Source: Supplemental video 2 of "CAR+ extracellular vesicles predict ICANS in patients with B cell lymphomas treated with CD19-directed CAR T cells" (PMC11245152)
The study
The authors study human T cells engineered with a chimeric antigen receptor (CAR) against CD19, a B cell surface protein. They examine extracellular vesicles carrying the CAR in cultures and in patients' plasma, and ask how these relate to the state of the T cells and to neurotoxicity after infusion.

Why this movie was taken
It documents the coculture used for the in vitro work. 19BBζ.eGFP.CAR T cells (CAR tagged with eGFP, green) are mixed with CD19+ KOPN8 target cells, a human B cell leukaemia line, stained beforehand with the membrane dye PKH26 (red). Transmitted light is merged in grey/white. Single panel with a grid overlay; live confocal imaging with a 20x objective, a single thick optical section, 37°C and 5% CO2. The methods give one image every 5 min for at least 16 h; the printed clock runs from 0:00:00 to 16:02:00 (h:min:s). No scale bar value is given.

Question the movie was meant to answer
How do the CAR T cells and the target cells behave over time when cultured together?

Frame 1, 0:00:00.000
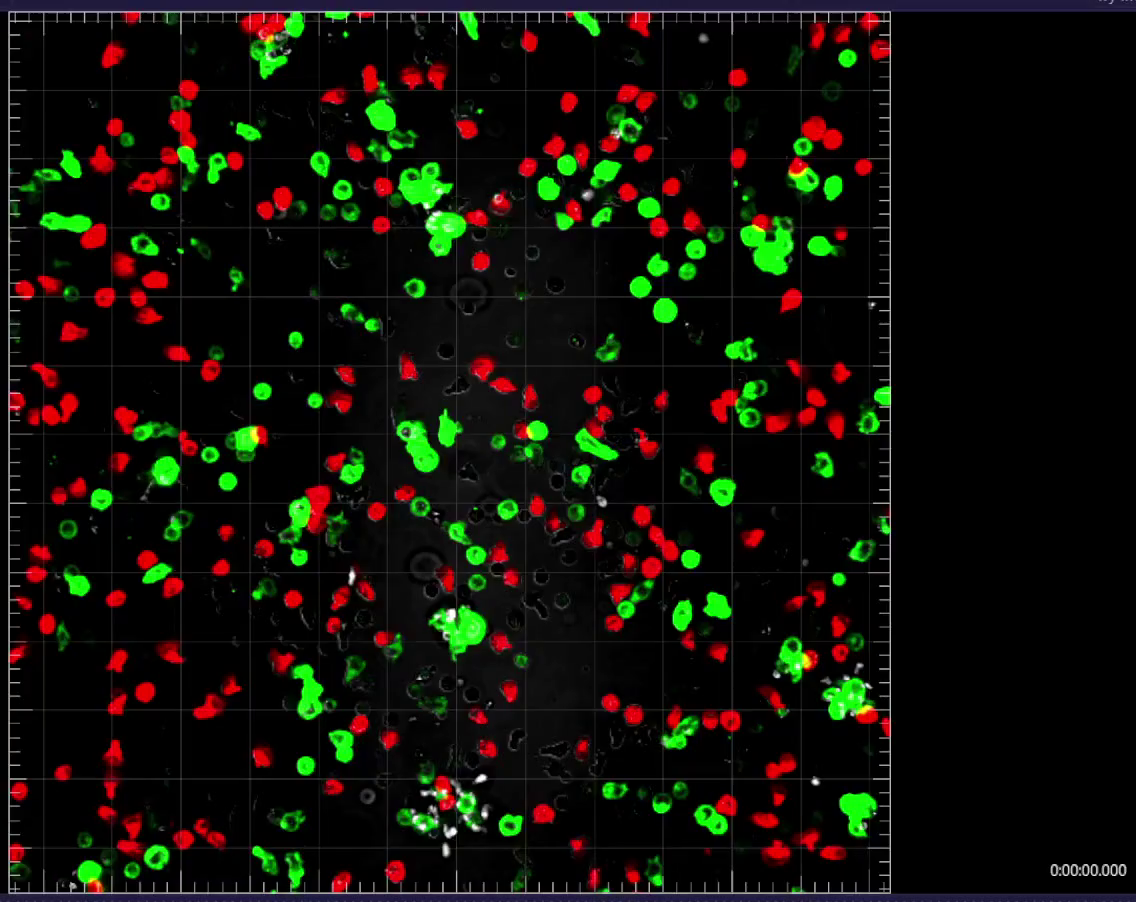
Two human cell populations have just been put together: T cells carrying an eGFP-tagged CAR against CD19, and KOPN8 B-leukaemia cells that display CD19 and carry PKH26 in their membranes. From other work, when the CAR binds CD19 it gathers at the contact and signals through its CD3ζ tail, with 4-1BB supporting survival and expansion. The T cell then delivers perforin and granzymes into the target, and may later divide. The coculture tests whether the T cells find, hold and eliminate their targets, and what engagement does to the T cells themselves; vesicles carrying the CAR are too small to resolve here.

At the start, the leukaemia cells are abundant, and most are single or in small groups with compact, strongly labelled bodies, so the target population is largely intact. The T cells differ widely in CAR-eGFP: dim cells show a rim, as expected for a surface receptor, while the brightest look filled, probably from saturation or internal CAR. Some are elongated, suggesting motility or activation. A few T cells already touch targets, with the two signals overlapping at the contact; these may be early synapses, though a thick section can also superimpose neighbours. Several T cell clusters already exist. Unlabelled cells are probably untransduced T cells.

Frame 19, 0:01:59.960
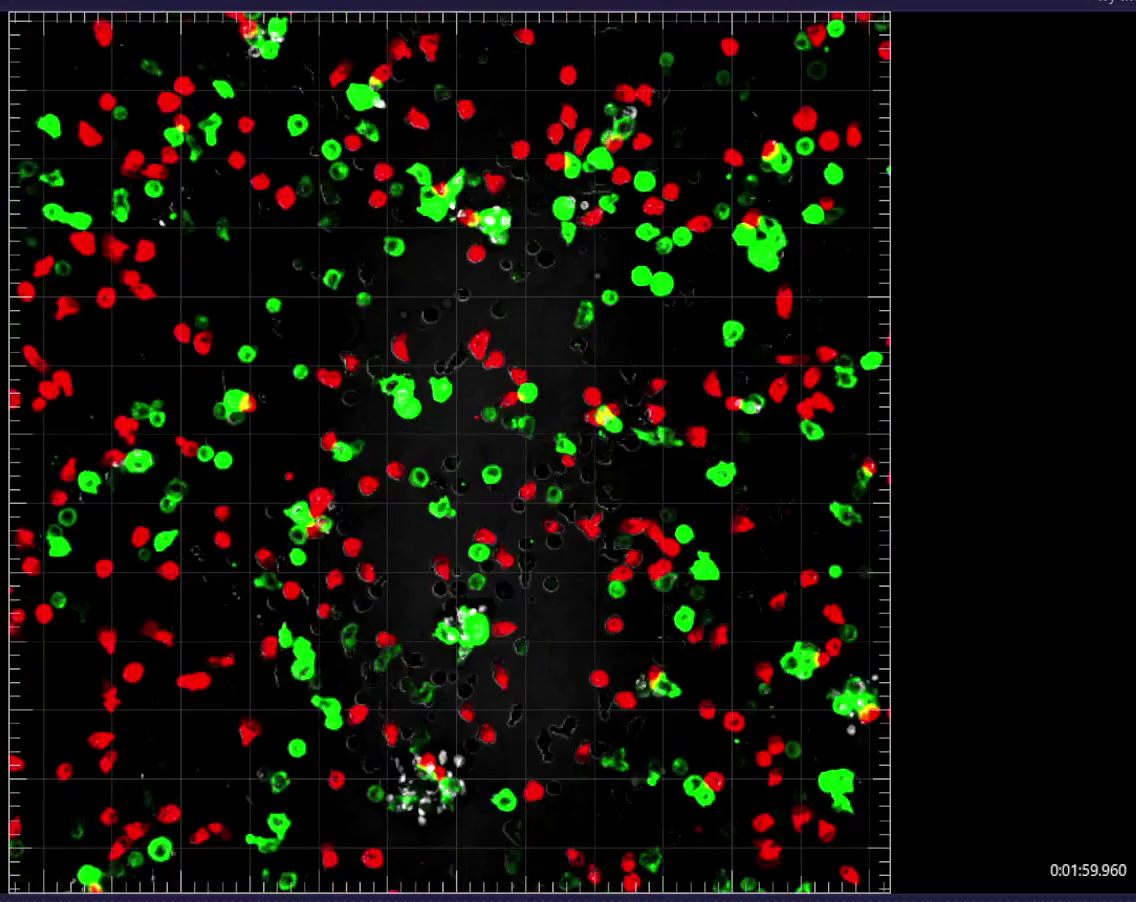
The CAR T cells are acquiring targets: in about two minutes by the clock, contacts where CAR-eGFP and PKH26 overlap become clearly more numerous. In one T cell cluster, a leukaemia cell now sits in a cleft between bright T cells. The neighbouring cluster has gained a target at its edge, and several smaller T cell-target groups have appeared elsewhere. Some pairs seen at the start remain joined although they have changed position, which favours real adhesion over chance overlap, probably CAR-CD19 binding reinforced by integrins. Overlap alone does not show that CAR has concentrated there or that it is signalling.

Many neighbouring cells, including isolated targets, shifted in the same general direction, so settling or medium flow probably brings cells together alongside T cell crawling. PKH26-labelled targets remain abundant and mostly compact, with no clear sign of killing. That fits an early, contact-forming phase, since in other work cytotoxic T cells usually take minutes to hours after contact to kill.

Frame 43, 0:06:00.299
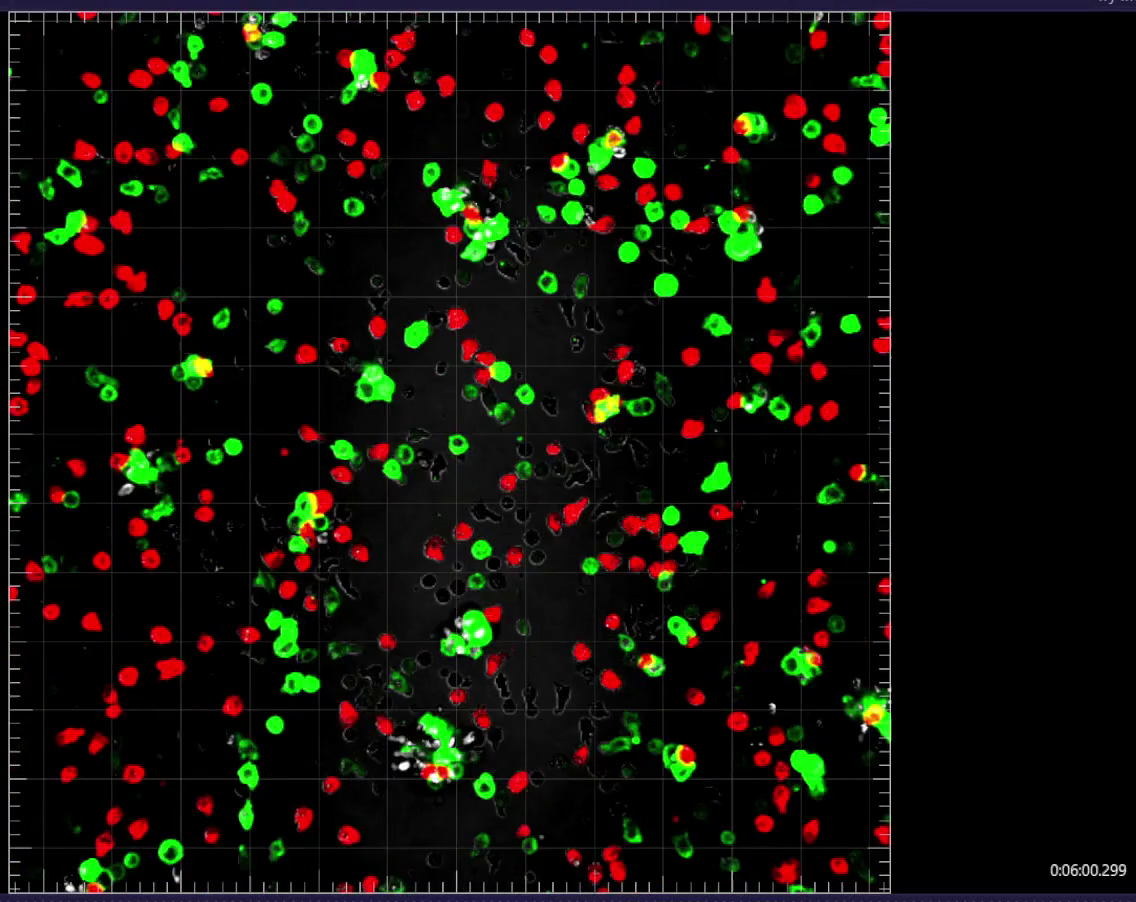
The CAR T cells are consolidating their first contacts while still making new ones. Separate zones of CAR-eGFP and PKH26 overlap increase by about a third in four minutes, and their total area by about three quarters, so new encounters and widening of older contacts both contribute. Several conjugates present four minutes ago persist while they drift and turn, so adhesion is outlasting movement. In some, overlap has spread from a narrow edge to much of the pair. Probably the T cell is flattening onto its target, as actin-driven spreading does at a synapse, though one cell sliding over another in the thick section would look similar. Membrane transfer (trogocytosis) is possible but not shown.

Two T cell clusters have drawn together around a leukaemia cell, which now lies between them, so several effectors may engage one target. More CAR-bright T cells also appear in the cluster rich in unlabelled cells. Contacts between T cells are looser: one nearby T cell has left its cluster, and a touching pair has separated.

Most targets remain unattached, compact and strongly labelled, so no killing is evident yet.

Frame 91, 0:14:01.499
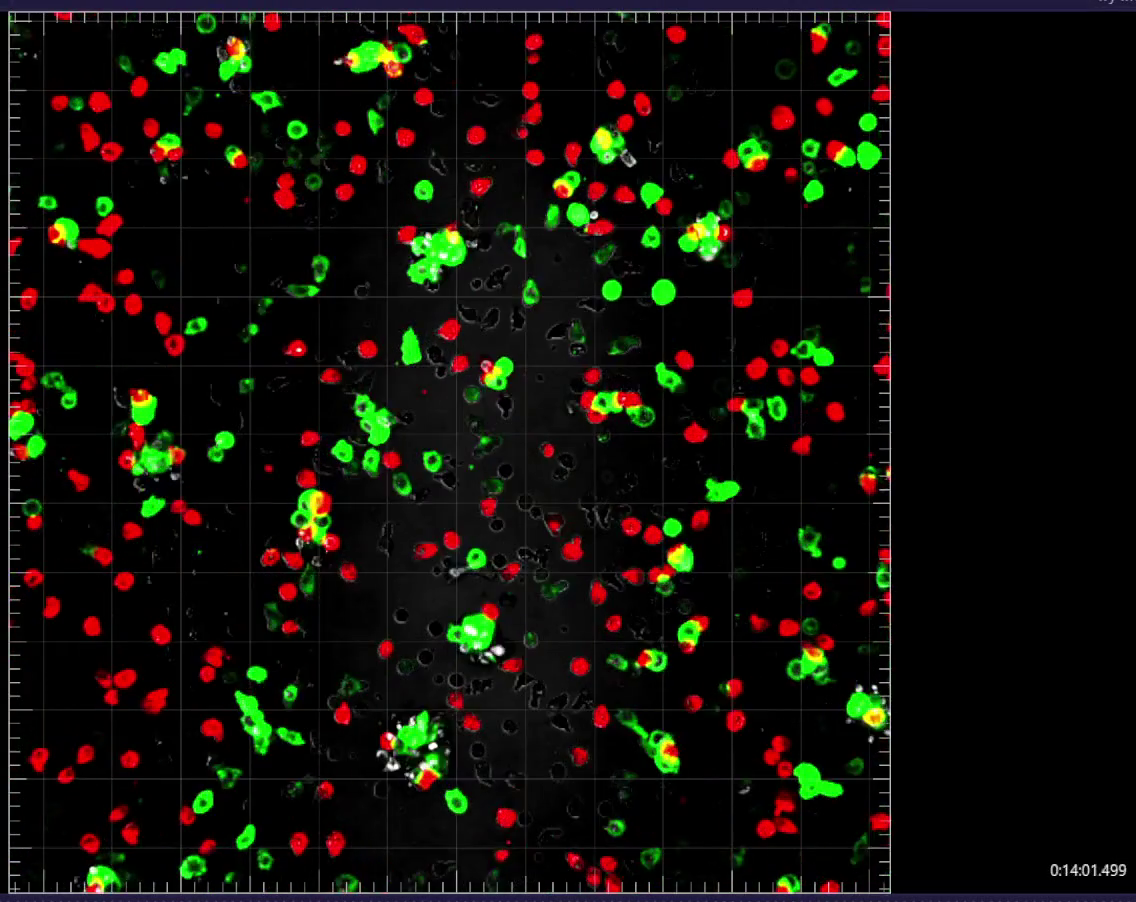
The CAR T cells are now moving their captured targets and gathering them into shared groups. One T cell has travelled steadily toward a nearby T cell cluster with its leukaemia cell still attached at the trailing side. Free targets beside this pair shifted much less, so active crawling, rather than flow alone, probably drives it. Such movement suggests that adhesion does not stop migration in every conjugate.

Engagement is also becoming multicellular: in one group, leukaemia cells now flank a CAR T cell on both sides, and elsewhere another T cell stretches toward an existing conjugate. The two T cell clusters that met earlier have compacted into one, but their target has shifted from between them to the edge, so that sandwiching was brief. A T cell cluster without an obvious target has loosened, and some T cells look more elongated, as in polarised crawling.

PKH26-labelled targets remain plentiful and mostly compact. Stable overlap after several minutes supports adhesion, but still shows neither signalling nor killing.

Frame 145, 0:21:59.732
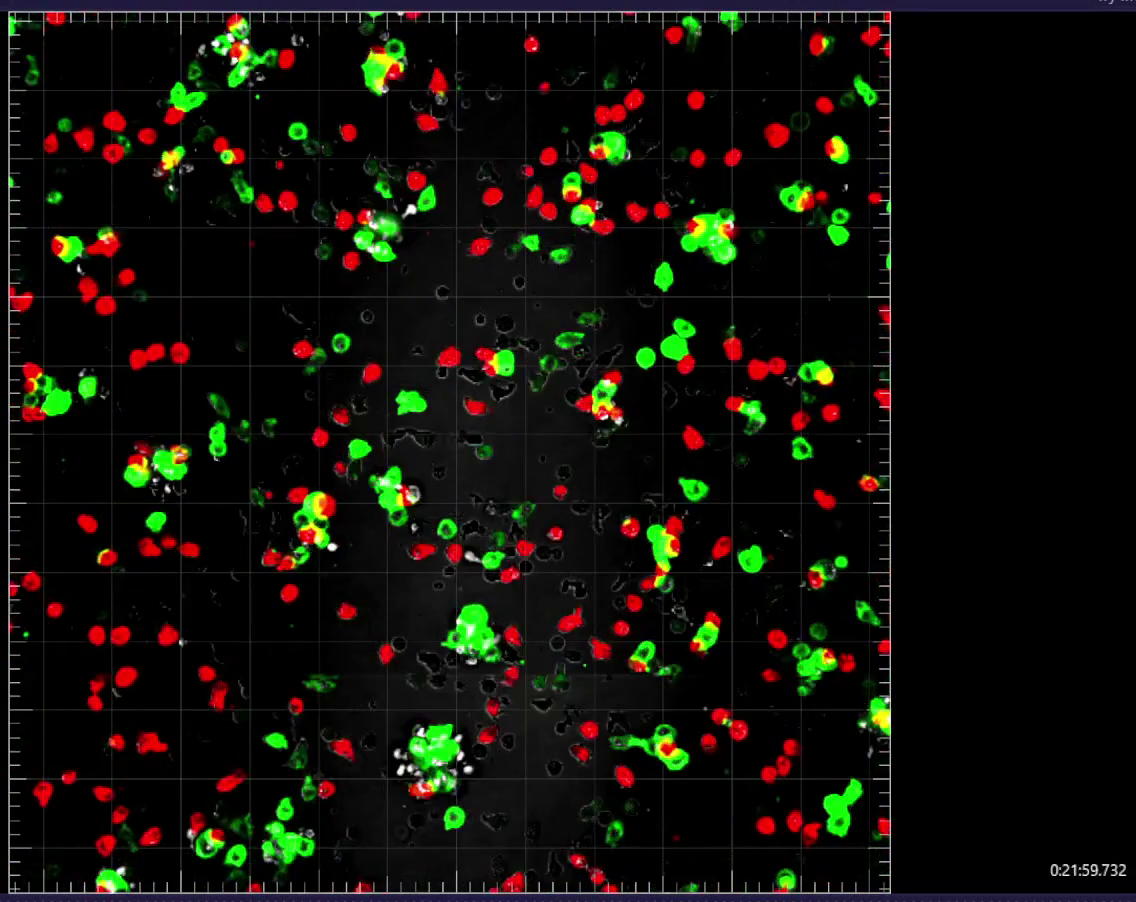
The CAR T cells are building target-centred groups and still adding contacts. In the group with leukaemia cells on both sides of a CAR T cell, the row first tightens into a rosette. At about 20 minutes PKH26 in one of its targets looks uneven, with bright, refractile material beside it, but several compact targets remain in the rosette two minutes later. Target deformation, membrane uptake by T cells or overlap of neighbours would explain this as well as perforin and granzyme attack. Refractile bodies already surrounded a T cell cluster at the start, before killing could be expected, so they are not a sign of injury by themselves; they may be rounded cells stacked out of focus.

Another T cell cluster, previously without an obvious target, touches a leukaemia cell and within a few minutes shows strong overlap along the contact. It then reshapes around that cell while moving, so T cells can acquire targets collectively. Elsewhere, an elongated T cell group travels much farther than nearby targets and gathers into a rounded cluster, supporting active migration.

Several older conjugates persist, and most PKH26-labelled cells remain intact and free, so killing is still not evident.

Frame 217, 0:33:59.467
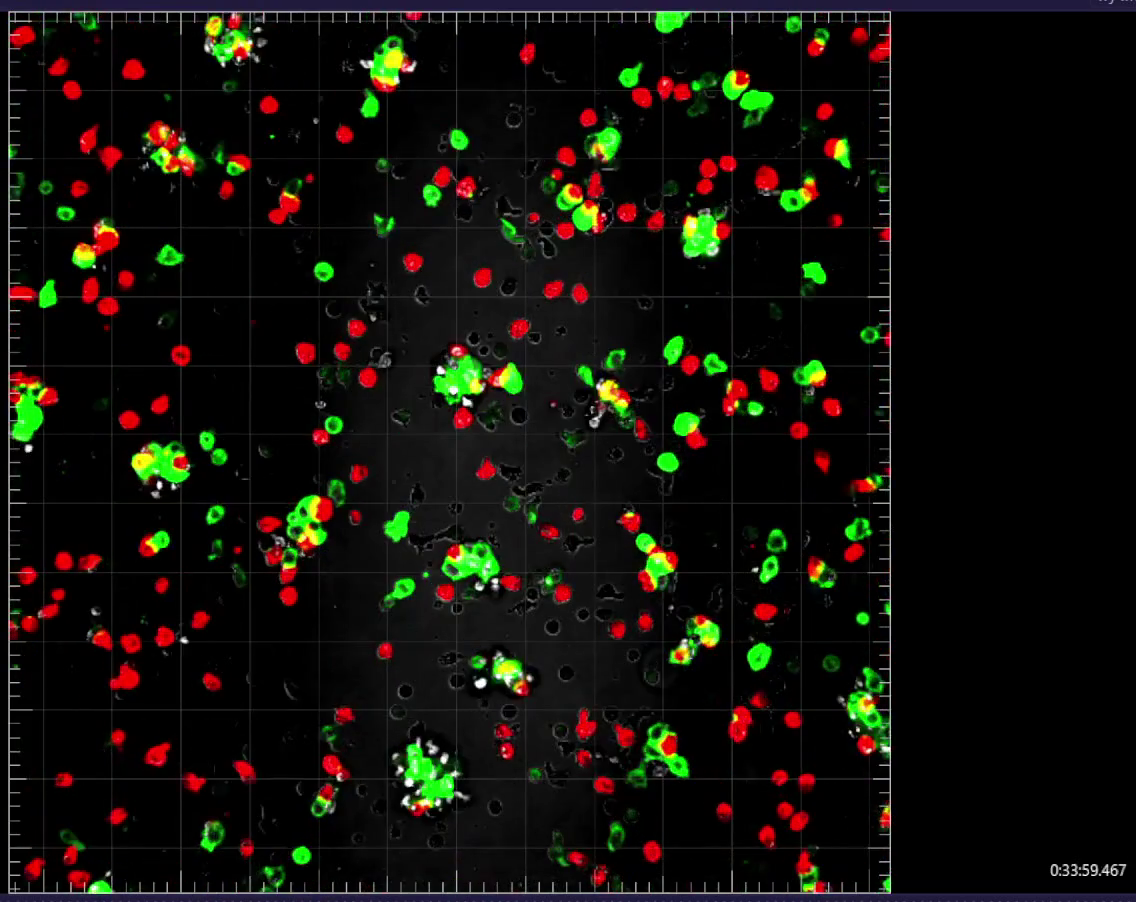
The CAR T cells are recruiting effectors and targets into larger groups, but these remain dynamic. One T cell cluster crosses a long stretch of the dish and slows beside an existing T cell-leukaemia conjugate, with further targets at its edge. Nearby free targets hardly shift, so active migration probably carries it. A second cluster carries its target into a patch of T cells and joins them in one elongated group.

In the conjugate that the first cluster reaches, CAR-eGFP and PKH26 overlap almost completely, then resolve again into a T cell and a target. That extensive overlap was therefore probably cell superposition or reshaping, not lasting membrane transfer. Another large cluster becomes abruptly smaller after 30 minutes, through dispersal or movement out of the optical section.

The number of T cell-target contacts rises until about 28 minutes and then levels off, while about a quarter fewer targets lie free than at the start, as expected if they are being captured. In the earlier rosette, targets stay pressed against T cells with refractile bodies beside them. Similar bodies ring a T cell-rich cluster with few targets, so they do not indicate injury. Most free targets remain compact, and broad killing is not evident.

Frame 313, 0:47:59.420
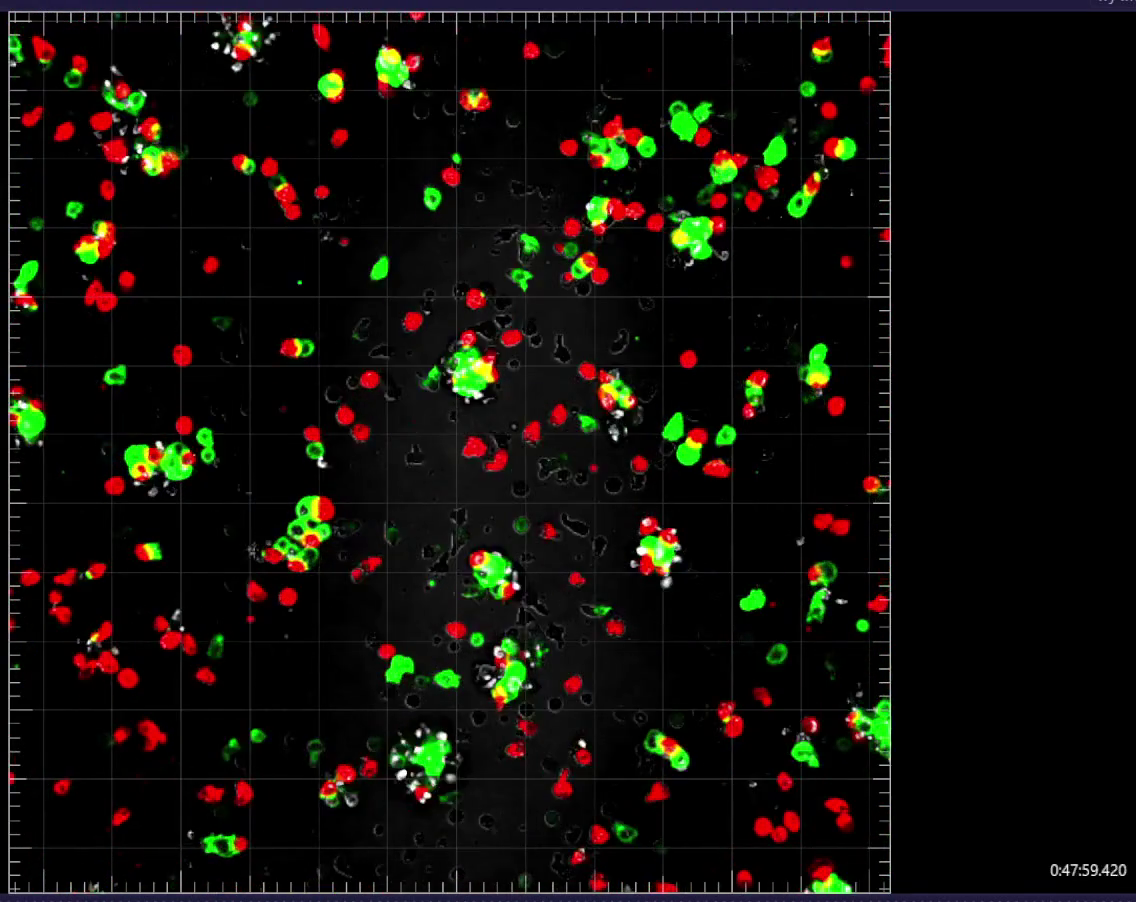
The CAR T cells are merging separate conjugates into compact, multi-target rosettes. Two neighbouring T cell-leukaemia groups close their gap, touch by about 40 minutes and fuse over the next few minutes into one CAR-bright core with targets around its rim. Similarly, the conjugate beside the large central cluster is drawn in, its target ending up pressed against the cluster. Crawling T cells probably pull these groups together, with CAR-CD19 and integrin adhesion then holding them; pooling effectors lets several attack each target.

Not every contact grows this way. One rounded T cell keeps its leukaemia cell capped by a narrow overlap zone for about ten minutes, resembling a stable synapse, while another group narrows into a row with T cells on both sides of a target.

Refractile bodies surround the merged rosette, and also a T cell-rich cluster with few visible targets, so they follow crowding more than target injury and are probably rounded cells stacked out of focus. About a third fewer targets lie free than at the start, but most of those remain compact, so attachment explains the loss without killing.

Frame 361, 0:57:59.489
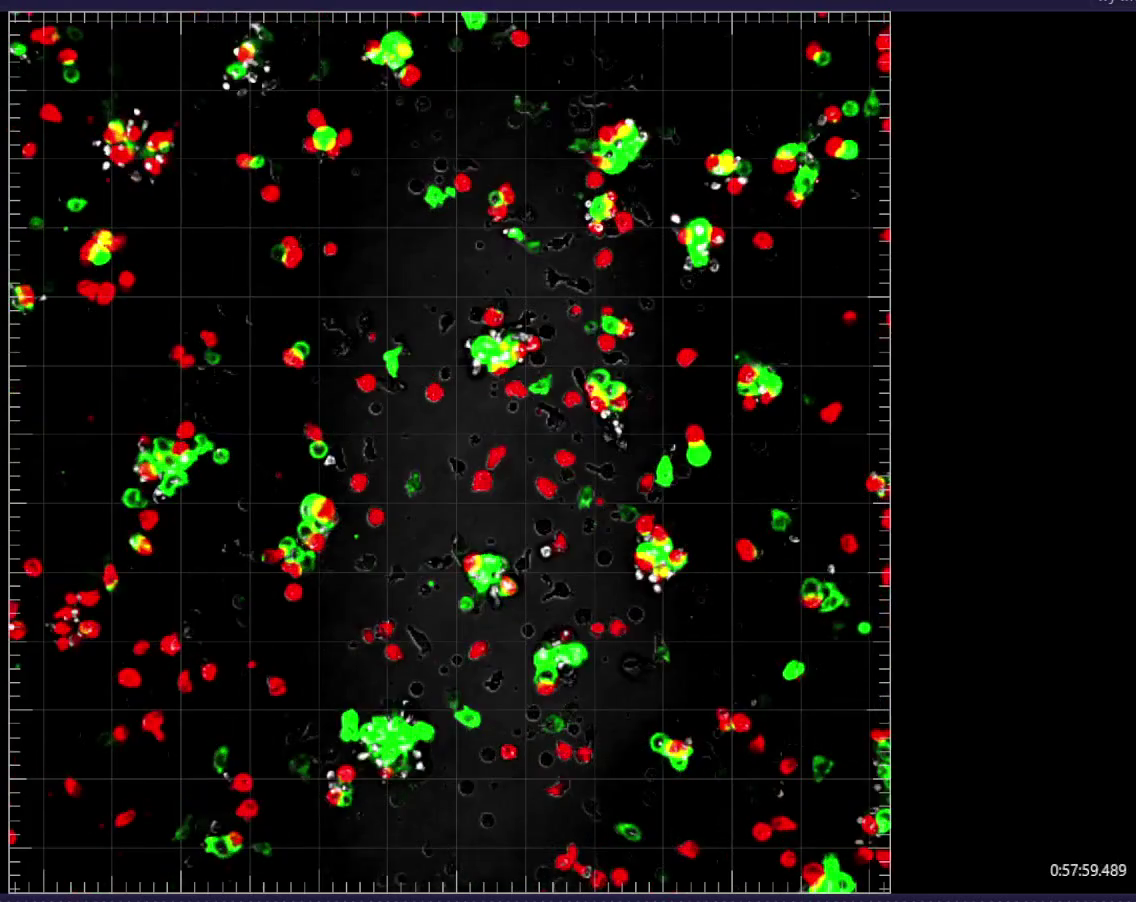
The CAR T cells are still pooling effectors around targets, now mainly by whole groups joining. A bright T cell group crosses a short gap to a small T cell-leukaemia conjugate, and within minutes they form one compact rosette with targets at its rim. Another T cell group fuses with a neighbouring rosette even faster. Active crawling probably closes these gaps, and adhesion then holds the cells together.

Engagement also builds target by target: one rounded T cell moves away from its earlier position and ends up with leukaemia cells on several sides. Elsewhere a single T cell keeps its narrow, capped contact throughout, so stable pairs coexist with growing groups.

Two T cell clusters lose most of their surrounding refractile bodies as their CAR-bright area expands and reshapes. Such rapid reversal favours stacked, out-of-focus cells over blebs or debris, as does a group of leukaemia cells with similar bodies and almost no CAR signal.

Only about half as many targets lie free as at the start. Those left are mostly compact and full-sized, so capture by T cell groups probably accounts for most of this early loss, with killing still unproven.

